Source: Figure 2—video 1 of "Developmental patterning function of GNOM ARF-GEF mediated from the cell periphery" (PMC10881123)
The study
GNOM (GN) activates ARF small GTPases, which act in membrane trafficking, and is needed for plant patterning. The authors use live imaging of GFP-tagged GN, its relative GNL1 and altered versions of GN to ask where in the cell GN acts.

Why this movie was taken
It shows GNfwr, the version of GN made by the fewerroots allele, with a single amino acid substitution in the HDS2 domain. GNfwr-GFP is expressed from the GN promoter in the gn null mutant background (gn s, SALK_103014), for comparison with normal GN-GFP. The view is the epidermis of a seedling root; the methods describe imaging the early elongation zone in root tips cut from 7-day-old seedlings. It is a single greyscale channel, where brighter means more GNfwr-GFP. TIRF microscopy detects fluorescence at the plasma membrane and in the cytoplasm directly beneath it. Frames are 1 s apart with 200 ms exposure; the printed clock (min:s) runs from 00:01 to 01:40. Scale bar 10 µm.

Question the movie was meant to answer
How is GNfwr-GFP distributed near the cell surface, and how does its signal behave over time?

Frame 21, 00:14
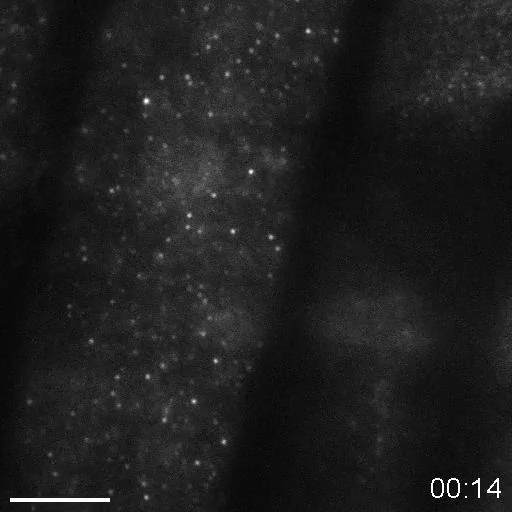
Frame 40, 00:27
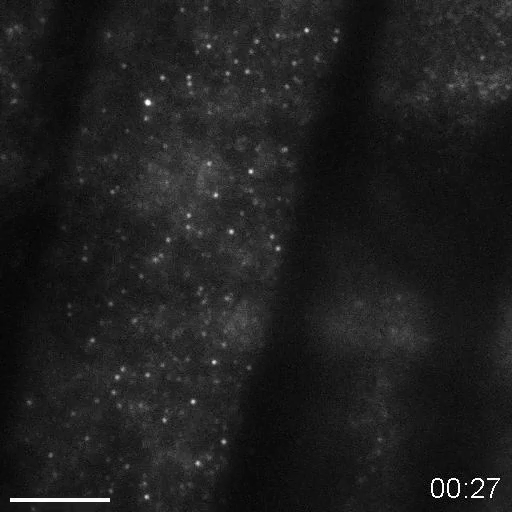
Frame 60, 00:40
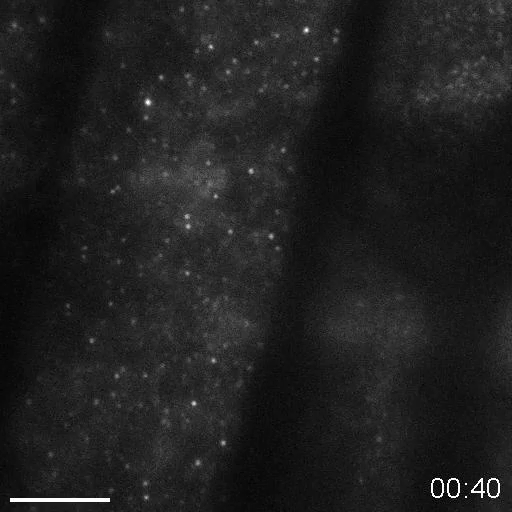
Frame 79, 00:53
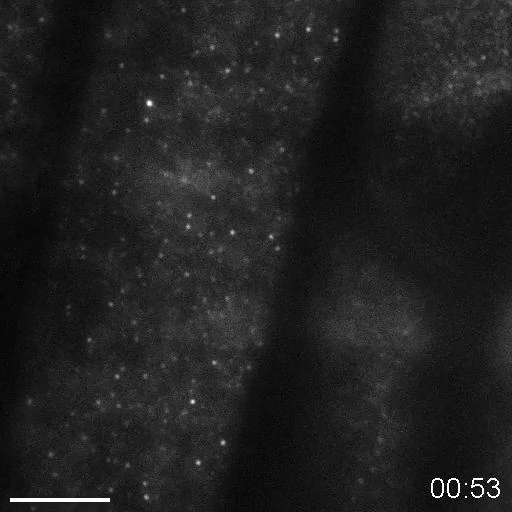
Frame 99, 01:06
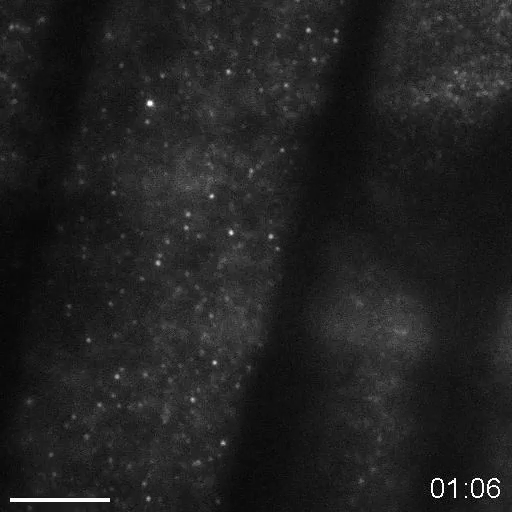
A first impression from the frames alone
Several events noted separately seem to be one site that alternates between a compact punctum and a loose cluster. A punctum peaks at 00:03 and fades. An irregular cluster occupies almost the same place at about 00:15-00:27. The site is weak from about 00:31 to 00:43, shows faint structure at 00:46, is a compact bright punctum at 01:03-01:06, a doublet at about 01:09-01:11, and a loose patch until about 01:25. By eye these positions all lie within roughly 0.7 µm. The notes treat them as different sites. If it is one site, GNfwr returns repeatedly to a marked spot, or a small group of compartments held there tightens and loosens. That is neither a permanent anchor nor a one-off visit. Membrane identity and the form of the cycle are guesses. A tethered compartment rocking in depth could also look compact then blurred, but a common focus change does not fit because nearby puncta stay compact.

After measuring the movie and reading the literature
Changing cluster is mostly two neighbouring GNOM spots
At this one site, a spot of mutant GNOM protein that seemed to switch between tight and loose forms is, for most of the movie, a nearly fixed spot plus a brighter-and-dimmer wandering spot within about one micrometre of it.

The reader saw several events within about a micrometre and proposed one site that tightens and loosens. The events are real, but between 14 and 80 s they are best read as two things side by side. This concerns one site in one cell. It cannot say what either structure is: there is one channel and no measure of depth.

With duplicates removed (100 frames), a modest punctum stays in place while a second signal wanders to its lower left. The fixed one sits at (160.65,255.1) from 14 to 66 s, scatter below 0.1 µm. Half-overlap makes the 'cluster' at 15-27 s; the second signal then fades, moves over 1 µm away and brightens at 63-68 s. That returning compact punctum lies 0.87 µm from the first, with the fixed one present in all 6 frames. So the reader's refutation test is met for the two compact phases, although grouping the events as one neighbourhood was right.

How firm is the split? Both spots pass a strict test in 43 of 67 frames. Sixteen other puncta pass in a median 8% of sampled frames, but one equals this site's 67%; simple model choice is much weaker, since others favour two components half the time. The mobile signal's identity through its dim phase is not established (p 0.11-0.18), and that it lay on the fixed one at the start is a guess.

Local intensity, corrected for neighbours, runs 5227, 2806, 6926 and follows the mobile signal, so material is not merely rearranged. Yet this variability is ordinary for puncta here. The mobile signal is broader when dim, which simulation does not attribute to fitting; depth movement is favoured, recruitment not excluded.

At 67-75 s the fixed punctum shifts about 0.3 µm beside the mobile one. Simulated overlap does not produce this, but it is a single event and steps of this size are usual.

Nothing shows attraction: 2 of 51 puncta have such a bright companion, 3.3% of random positions match this hand-picked site, and the low-threshold count shows none. GN-GFP movies cannot decide; GNL1 has no persistent puncta.

The source paper already reports stable puncta with limited movement, displacements up to about 1.5 µm and, in Fig 2E, a track converging on a stable neighbour. Erratic-then-static cortical vesicles are known for cellulose synthase. What is left is one resolved example.

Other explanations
Rivals 1 and 4 compete with the two-spot reading; the others are variants or causes within it, so the figures do not sum to one.
(1) One site tightening and loosening with conserved material: about 5%. Against: A persists, B is separately resolved, intensity changes about 2.5-fold. For: after 80 s, and in dim frames, the signal is one unresolved patch.
(2) Serial arrivals of different bodies beside A: about 30%. For: the tracker breaks B into 27-30, 57-59 and 63-100 s pieces; dim phase not above other companions. Against: smooth path in mean images.
(3) B moves in depth, as cause of its fluctuation: about 55%. For: B is broader when dim (sigma 2.47 below amplitude 60, 2.01 above 80; Spearman -0.44, p=0.0009; A shows none); simulated fixed-width spots give no such trend (0.08, sigma 1.88 and 1.94), so fit bias does not make it. Against: motion within the exposure, several unresolved spots, or recruitment could also do it; depth is not measured.
(4) Focus, drift or bleaching as main cause: under 3%. Neighbour mean correlates r=0.29 and declines from 1.34 to 0.77.
(5) Golgi stack: under 5%; paper never saw GNfwr there.
(6) B docks with or drags A at 67-80 s: about 15%. For: A shifts about 0.3 µm at 67-75 s; simulating a fixed A beside B gives shift 0.0 (sd 0.4 px, 9 frames), so overlap alone does not make it. Against: one event; neighbours move a median 1.5 px, q90 2.15, by a noisy tracker; such steps occur without a companion and lie within the paper's displacement range; labels are ambiguous after 76 s.

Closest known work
PMC10881123 (opened; source) is nearest: same stable puncta, same mobility range, and a converging pair in Fig 2E. Left as new: only a description of one fixed-plus-wandering pair, resolved frame by frame.
PMC8745698 (opened, passages): Arabidopsis cellulose-synthase vesicles move erratically at the cortex, then hold still 60-90 s. Similar erratic/static behaviour; different cargo, no fixed companion in what I read.
PMC8748900 (opened, passages): GNOM-GFP with PRAF/RLD, confocal localisation; no cortical dynamics in what I read.
PMC7997971 (abstract only, not opened): TGN zones in plants, background.

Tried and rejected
Low-threshold companion count: random positions score 0.47 median, puncta 0.34, so no attraction seen. Recurrence test: 142 revisiting pairs within 0.7 µm versus 15.7 expected, but dim persistent puncta crossing the threshold (A included) are split into 'revisits', so it does not show true returns. Two-component preference in 86 of 100 frames: dropped as main evidence because other puncta reach a median 50%. First A/B displacement comparison mixed mean and median; redone in a check, the contrast shrinks but holds. Fit bias as cause of B's widening and of A's shift: not supported by simulation. Drift, common intensity change and conserved regrouping rejected.

